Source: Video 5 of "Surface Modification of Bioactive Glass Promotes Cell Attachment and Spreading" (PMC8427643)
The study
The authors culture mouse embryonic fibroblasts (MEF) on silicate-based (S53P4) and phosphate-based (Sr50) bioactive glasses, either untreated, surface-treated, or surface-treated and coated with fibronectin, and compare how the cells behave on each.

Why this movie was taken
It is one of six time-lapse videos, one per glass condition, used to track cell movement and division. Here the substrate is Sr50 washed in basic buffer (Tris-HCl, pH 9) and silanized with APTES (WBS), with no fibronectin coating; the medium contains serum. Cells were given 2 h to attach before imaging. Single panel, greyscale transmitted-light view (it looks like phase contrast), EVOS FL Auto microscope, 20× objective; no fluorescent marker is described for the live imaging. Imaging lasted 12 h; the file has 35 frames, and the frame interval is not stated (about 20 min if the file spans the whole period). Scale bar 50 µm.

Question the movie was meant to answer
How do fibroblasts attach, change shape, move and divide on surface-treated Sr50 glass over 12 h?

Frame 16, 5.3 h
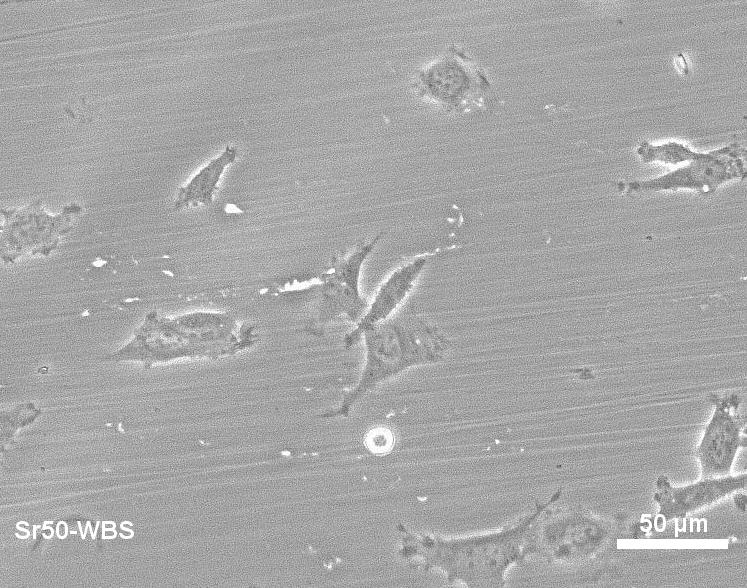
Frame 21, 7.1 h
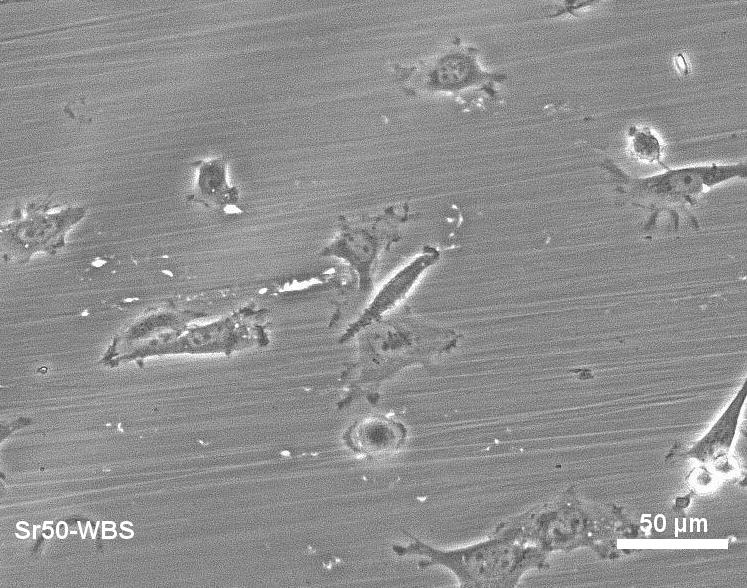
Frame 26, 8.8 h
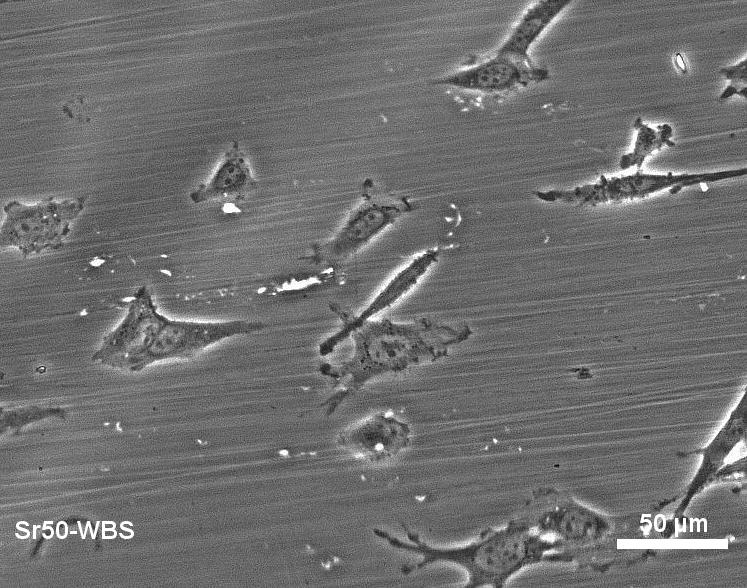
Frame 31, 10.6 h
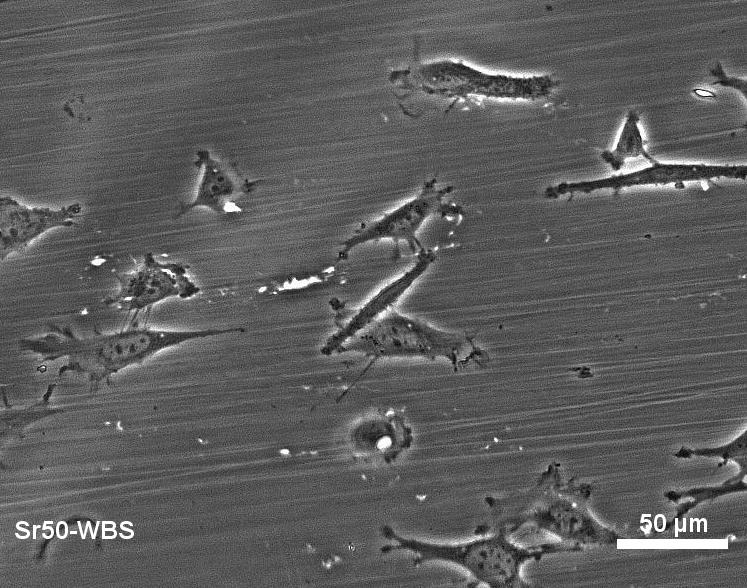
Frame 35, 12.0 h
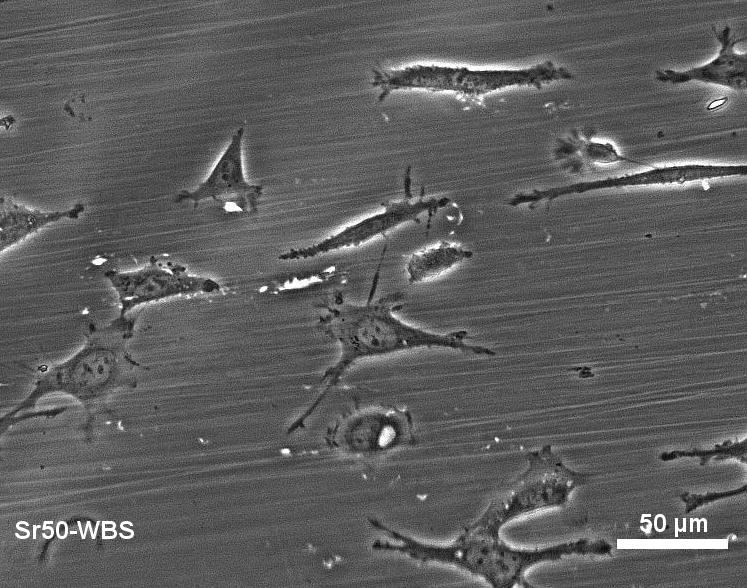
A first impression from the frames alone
A phase-bright inclusion appears and enlarges steadily inside the cell that spread last and never polarised. Seen: this cell stays round until about 5.6 h, flattens, then carries a small bright spot by about 8.8 h. The spot grows frame by frame, from roughly 15 to 40 µm² between 9.5 and 12.0 h, becomes elongated and stays with the cell. No other cell holds a comparable body. Steady growth argues against a single particle landing on the cell. Inference: it could be a swelling vacuole or macropinosome, engulfed material from the line of bright fragments under the cell, or mineral forming around ions released by the glass. It may reflect the stress that delayed attachment, or may itself block polarisation. Rising contrast and halo can inflate its apparent size.

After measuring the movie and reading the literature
A bright vacuole-like body grows in one fibroblast
In one mouse fibroblast that flattened late on a treated phosphate glass, a bright body grew about tenfold in area over four hours, most simply a fluid-filled vacuole of a kind already known from other cells, although no test here shows what it contains.

First, what is missing: no dye, optical section or fast imaging exists for this cell, so the contents and depth of the bright body are untested, and the count is one body in one cell.

That fibroblast, on treated Sr50 glass, stayed round until about 5.6 h and then flattened into an oval that had not elongated by 12 h. At frame 24 (8.1 h) a bright spot about 2 µm across lies near its nucleus. It measures 10 µm² at 8.8 h, 14 µm² at 9.5 h and 36 µm² at 12 h, ending as an oval 9.5 by 4.9 µm. The first reader's sizes were accurate. At the strictest threshold the area slips back in the last frame.

The movie darkens and gains contrast, which can make bright things look larger. That danger is real: in the S53P4-WBS movie fixed particles swell from about 4 to 20 µm². Here the two fragments followed do not grow, and 41 fixed-position bright objects have a median change of 1.03; but the upper quartile is 1.68, and nine objects besides the body rose more than 1.8-fold and were not checked singly. The stronger argument is movement: the body shifts about 6 µm and leaves its first site at background brightness. It is neither a pit in the glass nor a display effect.

The best reading is a watery vacuole of endocytic origin (about 65%). It starts small, is smooth and oval, and small bright dots come and go in the cell. Bright gaps between cells are as bright, so fluid can look like this; equally, a hole or trapped pocket of medium remains possible (about 20%). Engulfed debris or mineral fit less well. Fusion is not resolved at about 20 min per frame.

None of the five other movies gave a confirmed case, but the screen missed a spot visible by eye in a poorly spread cell on untreated Sr50, so absence is weak evidence. One cell in the source's Fig. 2b, on untreated Sr50 in the first hour, holds a cluster of bright ovals; this speaks against a special link to the treatment or to late attachment. The paper does not mention either.

Enlarging phase-lucent vacuoles made by macropinosome fusion are known (PMC3118192), as is a single giant vacuole in detached epithelial cells, though not in adherent ones (PMC11542918). What is left as new is only the setting. Links to delayed attachment, ions or blocked polarity are untested. Dextran loading with z-sections, and vacuole counts in late versus early attachers on all six glasses, would decide.

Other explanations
1. Hole, fold or pocket of medium under or through the cell (about 20%). For: gaps here are equally bright. Against: those seen are ragged or lens-shaped and change between frames; this is smooth, lasts 12 frames, starts tiny. Needs z-sections.
2. Engulfed fragment or cell remains (about 8%). For: fragments lie beside the cell. Against: neighbouring fragments stay put; a particle would not grow tenfold, though a phagosome round it could swell.
3. Mineral growing in the cell (about 3%). For: the glass dissolves. Against: about 120 µm³ in 4 h as a smooth oval. EDX would decide.
4. Lipid droplet or other organelle (about 2%): speed and size argue against (inference).
5. Contrast, halo or focus artefact (about 2%). A real danger: in S53P4-WBS fixed particles grow from about 4 to 20 µm², and a pit under a cell from 4.7 to 20-41 µm², so the measurement does detect it. Against here: the two fragments followed do not grow, the median fixed object does not, and the body moves. Nine fixed-list objects with ratio above 1.8 remain unexplained.
6. Pit in the glass, as in S53P4-WBS: rejected by movement and by the first site returning to background.

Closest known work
Nearest, PMC3118192 (opened, find-passages): phase-contrast time-lapse of glioblastoma cells given MIPP; macropinosomes fuse into progressively larger phase-lucent vacuoles within hours; normal skin fibroblasts also vacuolate. Same: phase-bright bodies enlarging over hours. Differs: drug-induced, many vacuoles, dye-proven.
PMC11542918 (opened, find-passages): suspended MCF-10A epithelial cells with disrupted actin form one giant vacuole by a macropinocytosis-like route and fusion; it also occurs occasionally without drug. Same: a single growing vacuole tied to attachment. Differs, and counts against a parallel: adherent cells did not form it; ours grew after attachment.
PMC4689489 (opening only): growth-factor-induced macropinocytosis in MEFs. PMC4329815, PMC5342458 (openings only): reviews of macropinosome vacuoles and vacuolization.
Left as new: only the setting, one undrugged MEF on treated phosphate glass. Title/abstract searches 27, 35 and 36 showed no paper on vacuoles in cells on such glass; that is a limited search.

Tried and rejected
Artefact test with fixed fragments and three thresholds: growth survives, with the exceptions listed. Substrate pit: rejected by movement. State of the glass before spreading: cannot be judged, as the round cell and its halo covered the site in frames 1-18. Screen of six movies: finds the known body as positive control but missed a spot visible by eye in untreated Sr50, so its zeros are weak. Small-dot listing: too noisy to show fusion. Rim versus core brightness: not decisive because of saturation. Cells per movie with any bright spot were not counted, so no late-versus-early comparison is offered.

